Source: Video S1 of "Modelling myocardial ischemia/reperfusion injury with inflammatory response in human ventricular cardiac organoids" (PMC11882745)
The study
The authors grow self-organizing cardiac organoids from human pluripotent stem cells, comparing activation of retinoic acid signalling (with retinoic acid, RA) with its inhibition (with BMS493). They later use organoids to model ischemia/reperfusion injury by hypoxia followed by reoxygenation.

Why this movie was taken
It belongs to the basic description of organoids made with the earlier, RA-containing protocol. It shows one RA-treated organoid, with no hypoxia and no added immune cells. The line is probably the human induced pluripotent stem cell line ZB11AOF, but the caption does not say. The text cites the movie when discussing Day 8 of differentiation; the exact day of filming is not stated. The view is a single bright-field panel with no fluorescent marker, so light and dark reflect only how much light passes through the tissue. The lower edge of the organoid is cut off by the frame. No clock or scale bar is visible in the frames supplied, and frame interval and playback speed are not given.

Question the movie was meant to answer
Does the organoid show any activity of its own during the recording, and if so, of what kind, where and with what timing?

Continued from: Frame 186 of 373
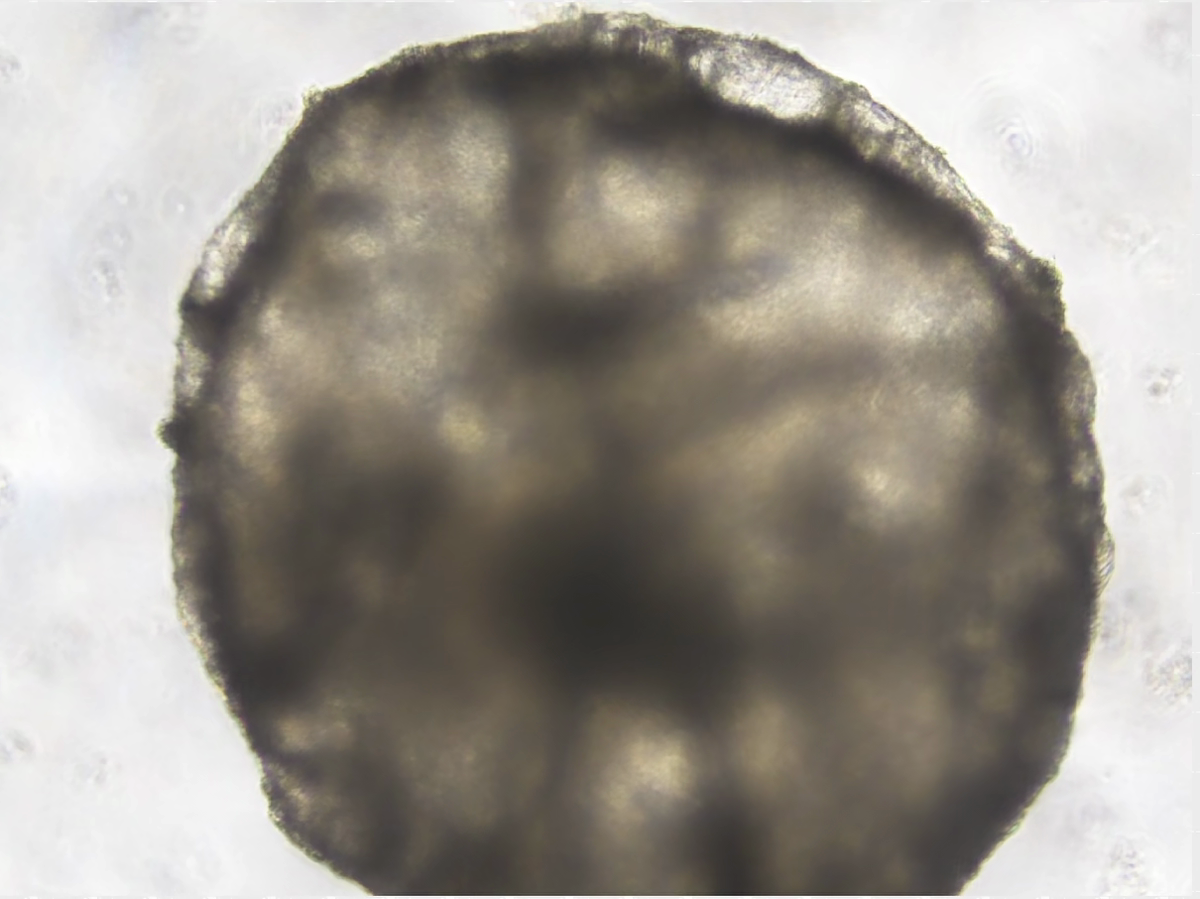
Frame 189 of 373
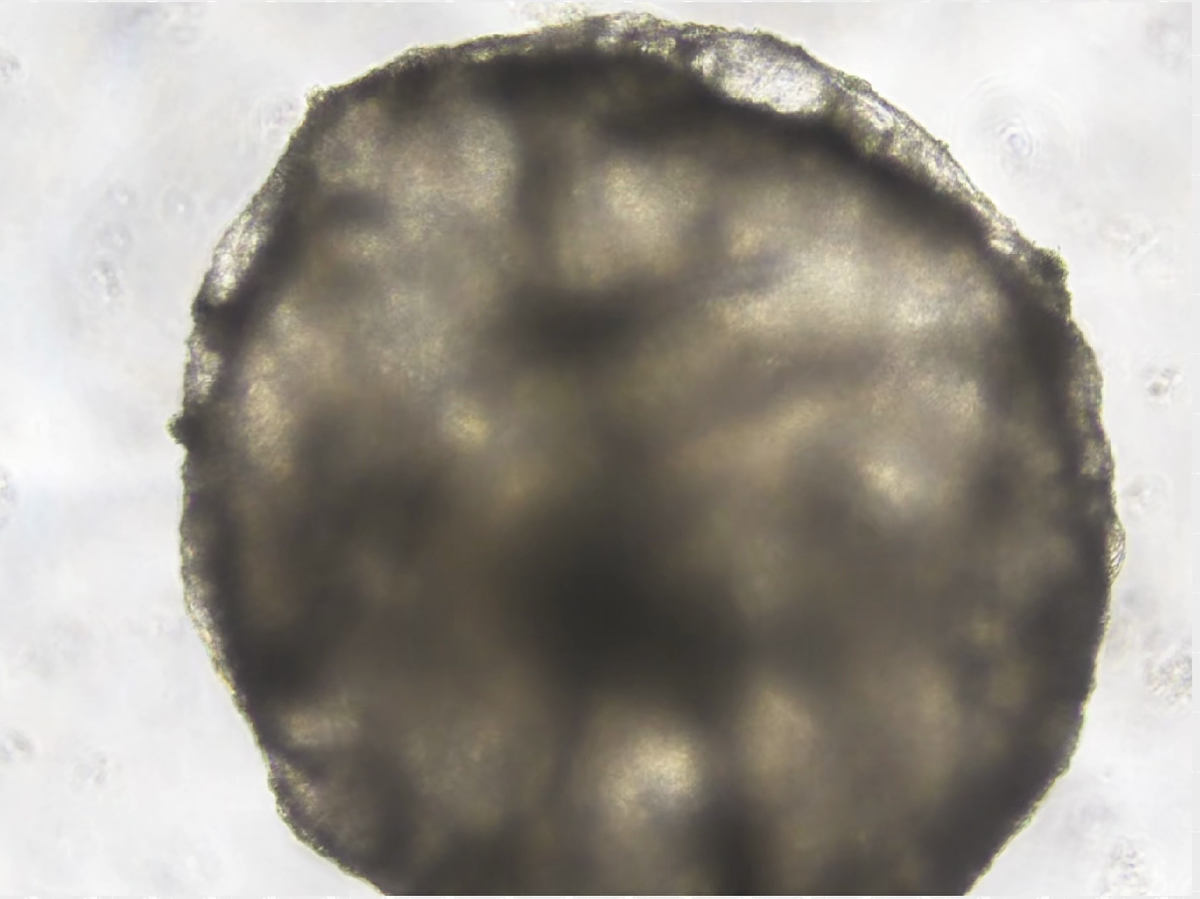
The organoid's second beat has moved from the far side to the clump side. The clump-bearing wall keeps moving inward fairly steadily, while the far wall moves outward by about the same amount or slightly more, back to its resting position and a little past it, so overall narrowing has stopped.

The same opposed movement followed the first pull about 121 frames earlier. That repeat suggests a stereotyped mechanical sequence, probably set by where the cardiomyocytes lie, which of them fire first, and how the organoid rests, rather than a chance shift.

The deep mass is carried the same way as the walls by about half as much, and the central bands by less, so the movement is graded rather than the uniform slide seen between beats. Tissue near the clump is therefore probably shortening while the far side relaxes or is stretched, and the organoid as a whole is tipped toward the far side. Bright-field movement alone cannot divide the motion between these. The inner layer beside the pale pocket remains apart from its covering, so recovery is not complete.

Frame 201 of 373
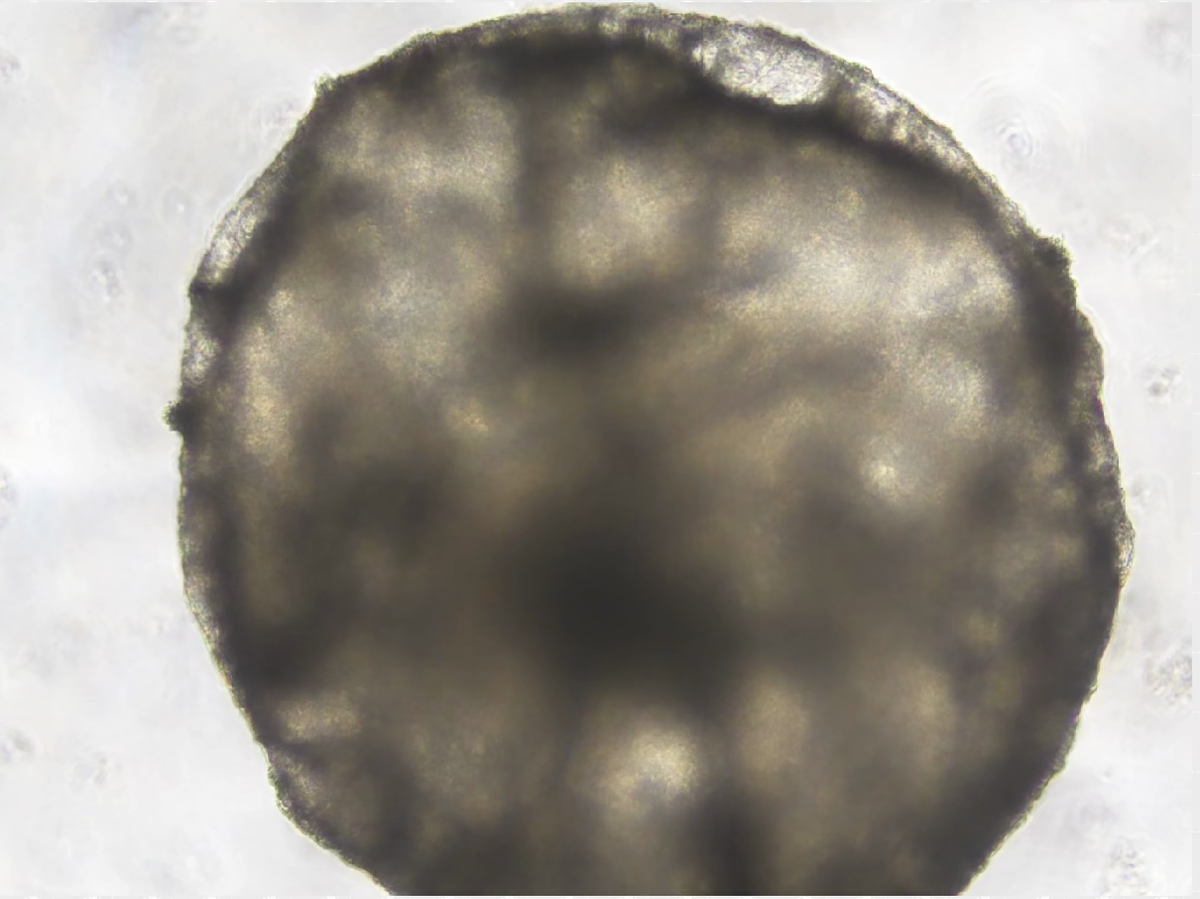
The organoid passes the peak of its second beat and begins to relax. The far wall moves outward, mostly in the early part of the interval, and ends well beyond its resting position. The clump-bearing wall is drawn in slightly further, until about frame 194, before it reverses and moves outward through the second half. The upper edge also rises, from a dip to above its resting level, so the organoid ends wider and displaced toward the far side. Underneath, calcium is probably being cleared and crossbridges are detaching, while stretched tissue and matrix recoil.

The dense inner layer beside the pale pocket settles back toward its covering, narrowing the strip and restoring the pocket's scalloped lower border. This tissue has now deformed and recovered twice, which suggests a durable mechanical link between the two layers.

The first beat ran in the same order and at a similar delay after its onset. The clump side both starts and finishes later than the far side, which fits a delay in activation, but the far wall's overshoot shows that rocking also contributes. Slow residual recovery may remain.

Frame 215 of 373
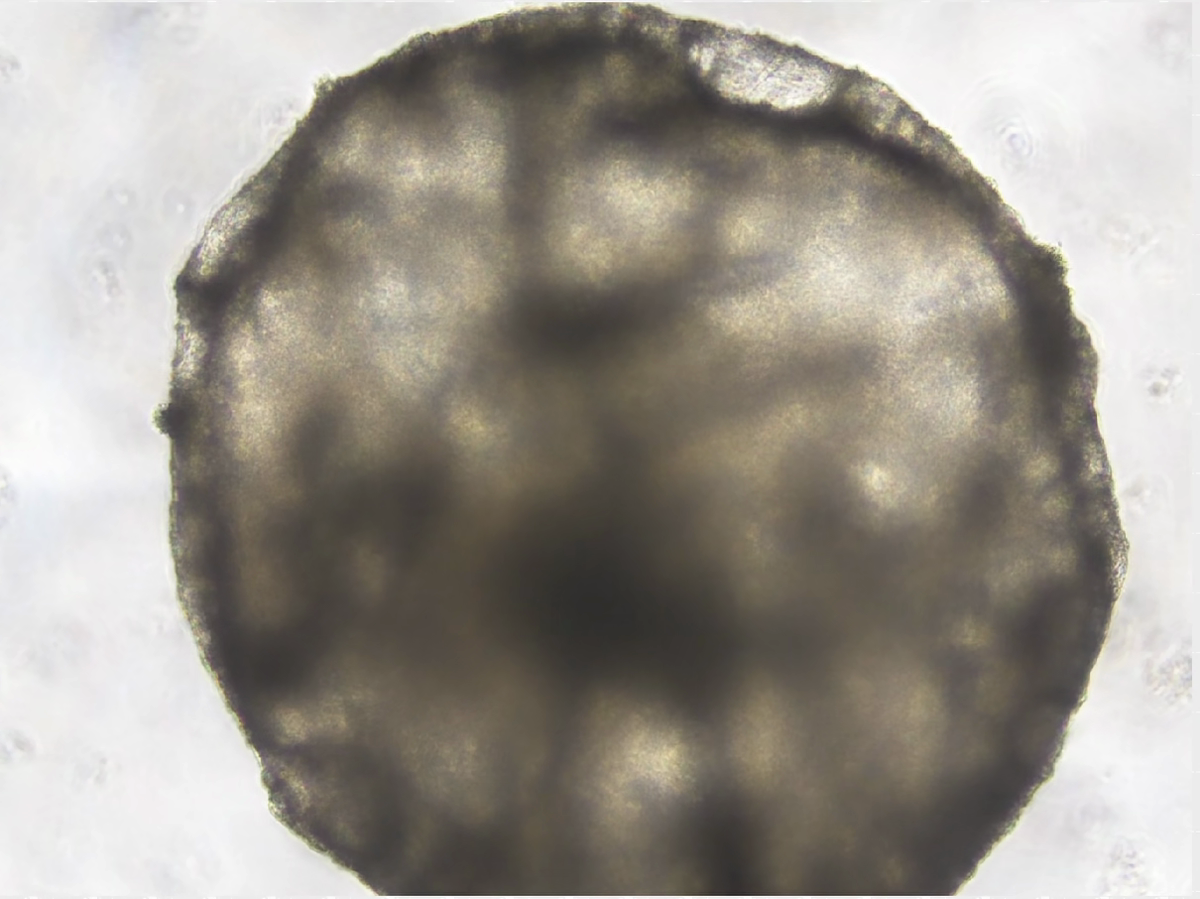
The organoid moves from fast relaxation into the slow tail of its second recovery. The clump-bearing wall moves outward mainly in the first half, then creeps. This fits falling crossbridge tension, with elastic recoil of tissue and matrix probably finishing the job as calcium nears its resting level.

The far wall drifts inward, back toward rest from its overshoot, by less than the clump-bearing wall gains, so the organoid still widens a little. Interior pale patches and the deep mass also shift toward the clump, but less than that wall does. Such graded movement suggests two processes at once: tissue near the clump regaining length, and a loosely held organoid beginning to settle back. Beside the pale pocket, the strip between inner layer and covering narrows further, completing most of its recovery.

The first beat ended with the same slow phase at a similar delay, so recovery as well as contraction appears reproducible. No third pull appears, and regularity still awaits the next beat.

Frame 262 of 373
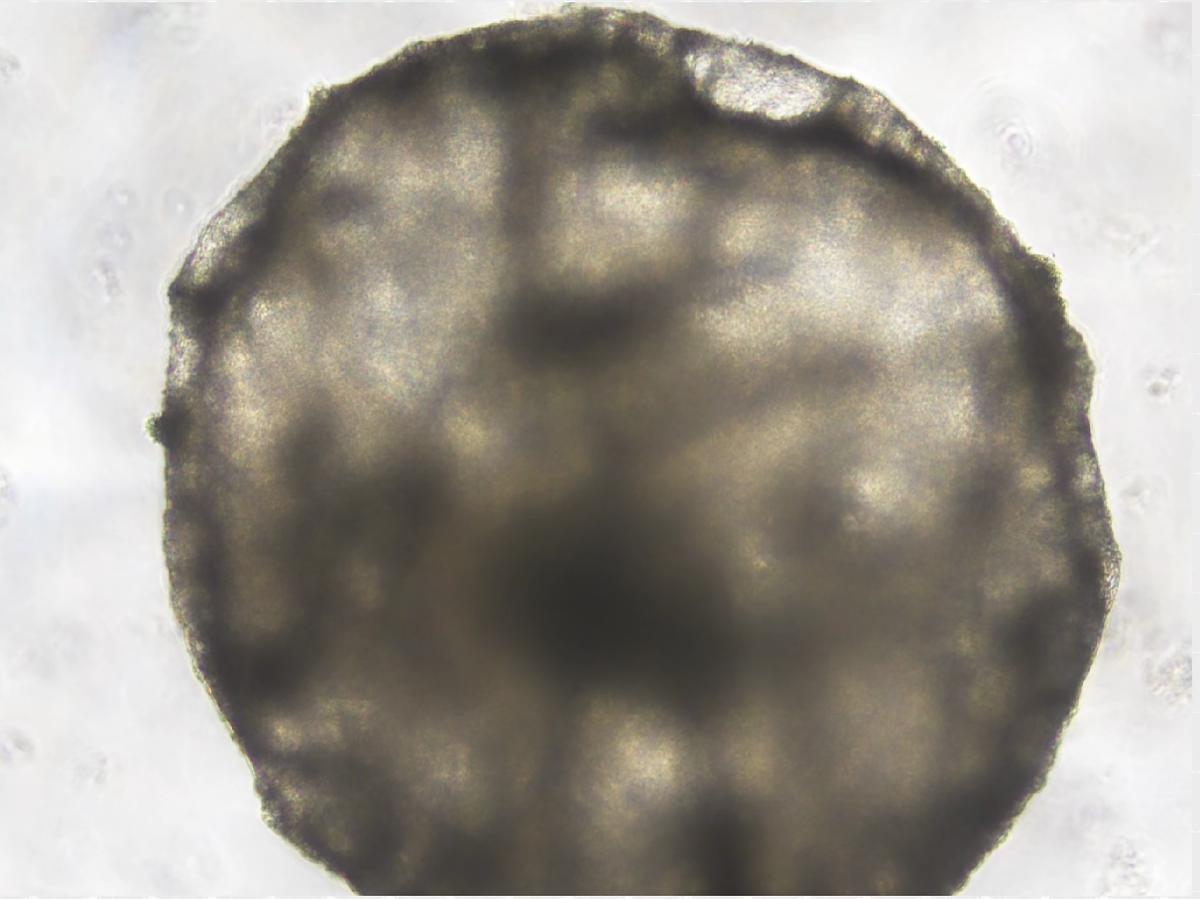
The organoid is settling after its second beat, sliding slowly back as a whole. Both side walls shift toward the clump-bearing side by similar amounts, so the width nearly holds. The upper wall, pale pocket and central bands also ease away from the upper edge. The slide slows gradually, with somewhat more of it in the first half, and is nearly complete by the end.

With no opposed wall movement, active shortening is an unlikely cause. The tissue is probably settling back after the beat displaced it, though slow recoil in the unseen lower part could contribute. The same slide followed the first beat at a similar delay, so it belongs to the beat's mechanical aftermath and is not chance drift.

No third pull appears. The pacemaker cells are probably depolarizing slowly toward threshold, although bright-field cannot show voltage. If the rhythm is regular, the next onset should come near frame 301; a beat well before or after that would point to an irregular pacemaker.

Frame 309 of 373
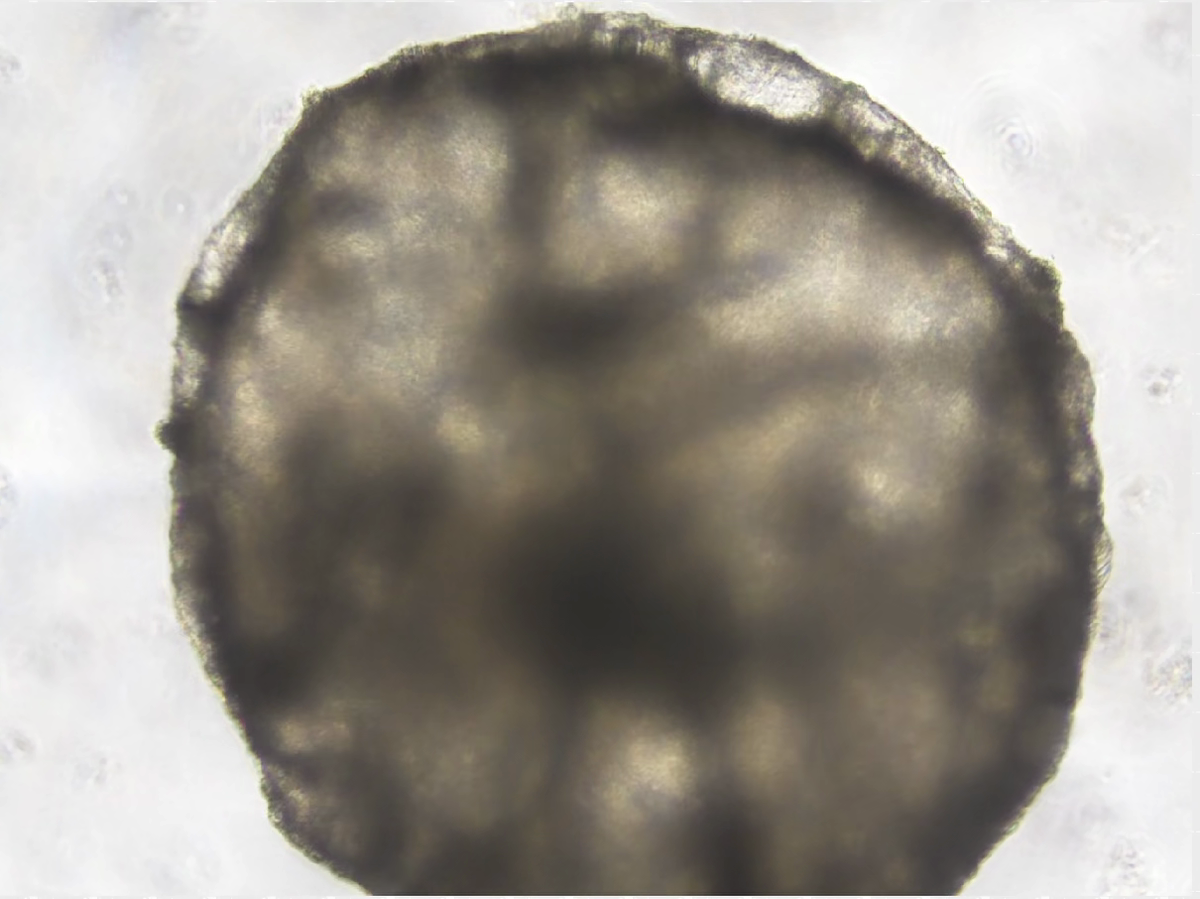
The organoid beats a third time, and on schedule. It stays still at its resting shape until frame 302. From frame 303 the far wall pulls inward first, for about four frames, while the clump-bearing wall bulges out very slightly; the clump-bearing wall then follows as the far wall turns back. By frame 309 both walls stand inward of rest, the upper edge has dipped, and the deep mass has been carried a smaller distance toward the far side, while debris in the medium stays put. The onset comes within a couple of frames of the one predicted near frame 301.

Two successive intervals of about 121 and 123 frames support a slow, regular rhythm. The same pacemaker cells probably drift to threshold at a similar rate each time, and coupled cardiomyocytes then release calcium and shorten. Three beats cannot exclude modest variability. The far wall has led every time, so the pacemaker may lie on that side or in the unseen lower part next to it, but movement alone cannot prove this.

The dense inner layer again pulls away from the outer covering beside the pale pocket, stretching the pale strip and flattening the pocket. A third recurrence strengthens the case for contractile tissue beneath a more passive covering, although tilting could still contribute.

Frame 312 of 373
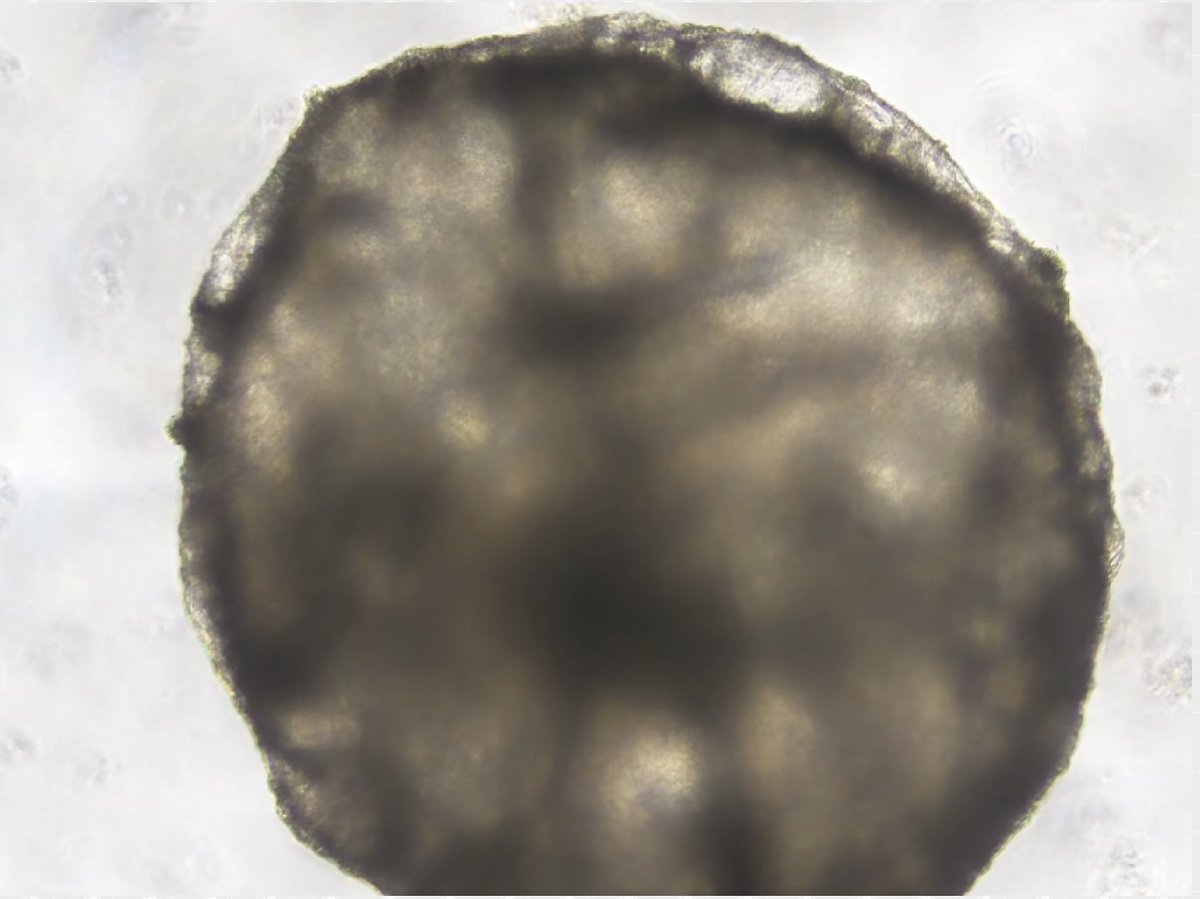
The organoid's third beat has passed from the far side to the clump side. The clump-bearing wall keeps moving inward at a steady pace while the far wall moves outward by about the same amount, to just past its resting position, so the width nearly holds. The deep mass is carried the same way by about half as much, and pale patches in the interior also shift toward the far side.

The same phase came 123 and 244 frames earlier in the two previous beats, so the mechanical sequence stays locked to each onset. That adds to the evidence for a steady pacemaker probably driving the same coupled cardiomyocytes each time.

The graded shift probably combines two effects. Tissue near the clump is still shortening while the far side, which contracted first, relaxes or is stretched; and the beat tips or slides the loosely held organoid toward the far side, carrying its interior along. Repetition alone cannot say how much each contributes. Beside the pale pocket, the inner layer remains apart from its covering, so recovery is still incomplete.

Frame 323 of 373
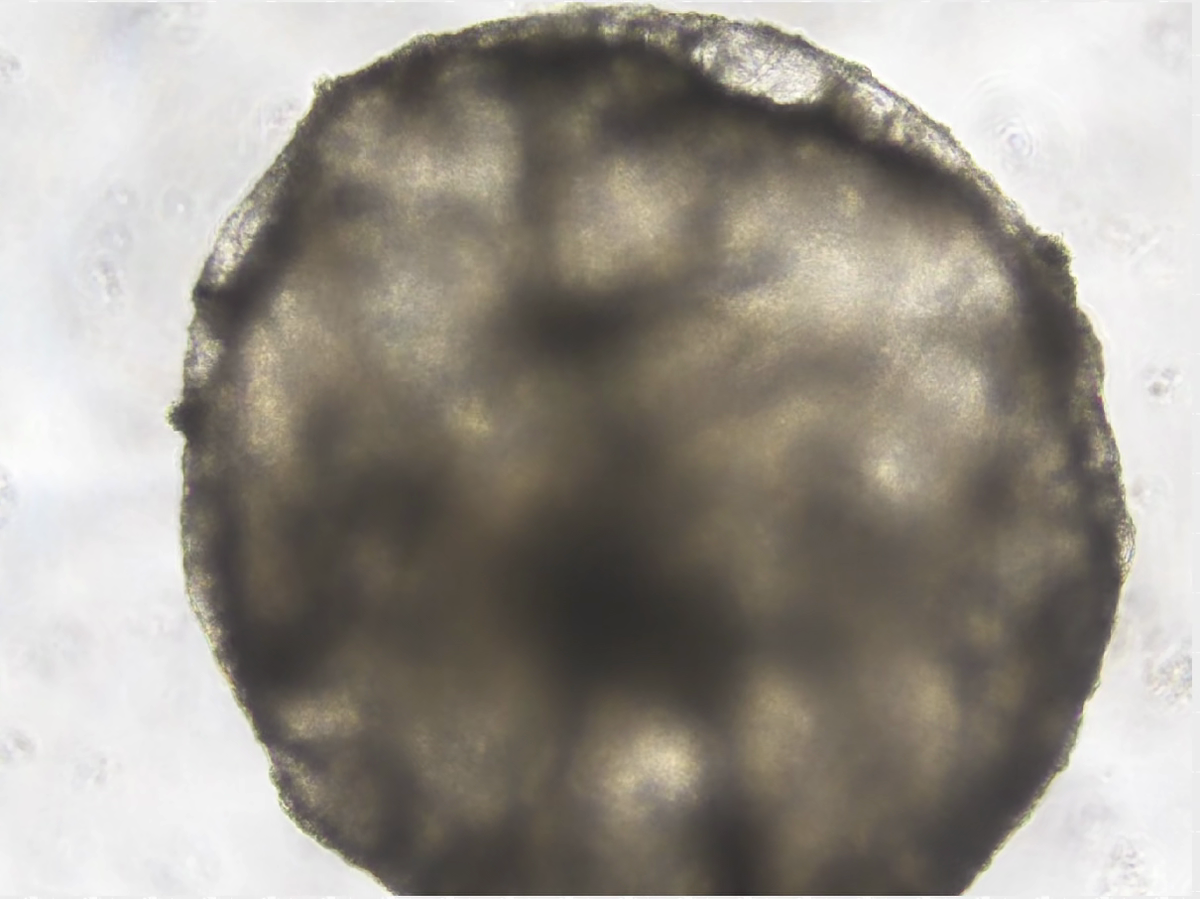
The organoid passes the peak of its third beat and begins to relax. The far wall moves outward, mostly early, and ends well beyond its resting position, while the clump-bearing wall is drawn in slightly further, until about frame 318, before it reverses, so the organoid ends wider. The upper edge rises from a dip to above its resting level. The deep mass, already displaced toward the far side, ends this interval about where it began, so the outer wall moves relative to the interior and the upper half changes shape as well as sliding, although tilting could add to this. Underneath, calcium is probably being cleared and crossbridges are detaching as stretched tissue recoils.

The inner layer beside the pale pocket settles back mostly late, narrowing the strip and restoring the pocket's scalloped border. It still stands apart while the far wall is moving outward, so that movement, which carries the wall past rest, is mainly stretch or displacement and not local relaxation alone.

All three beats have now run in the same order and with similar delays, which suggests reproducible contraction and recovery. Slow residual recovery probably remains.

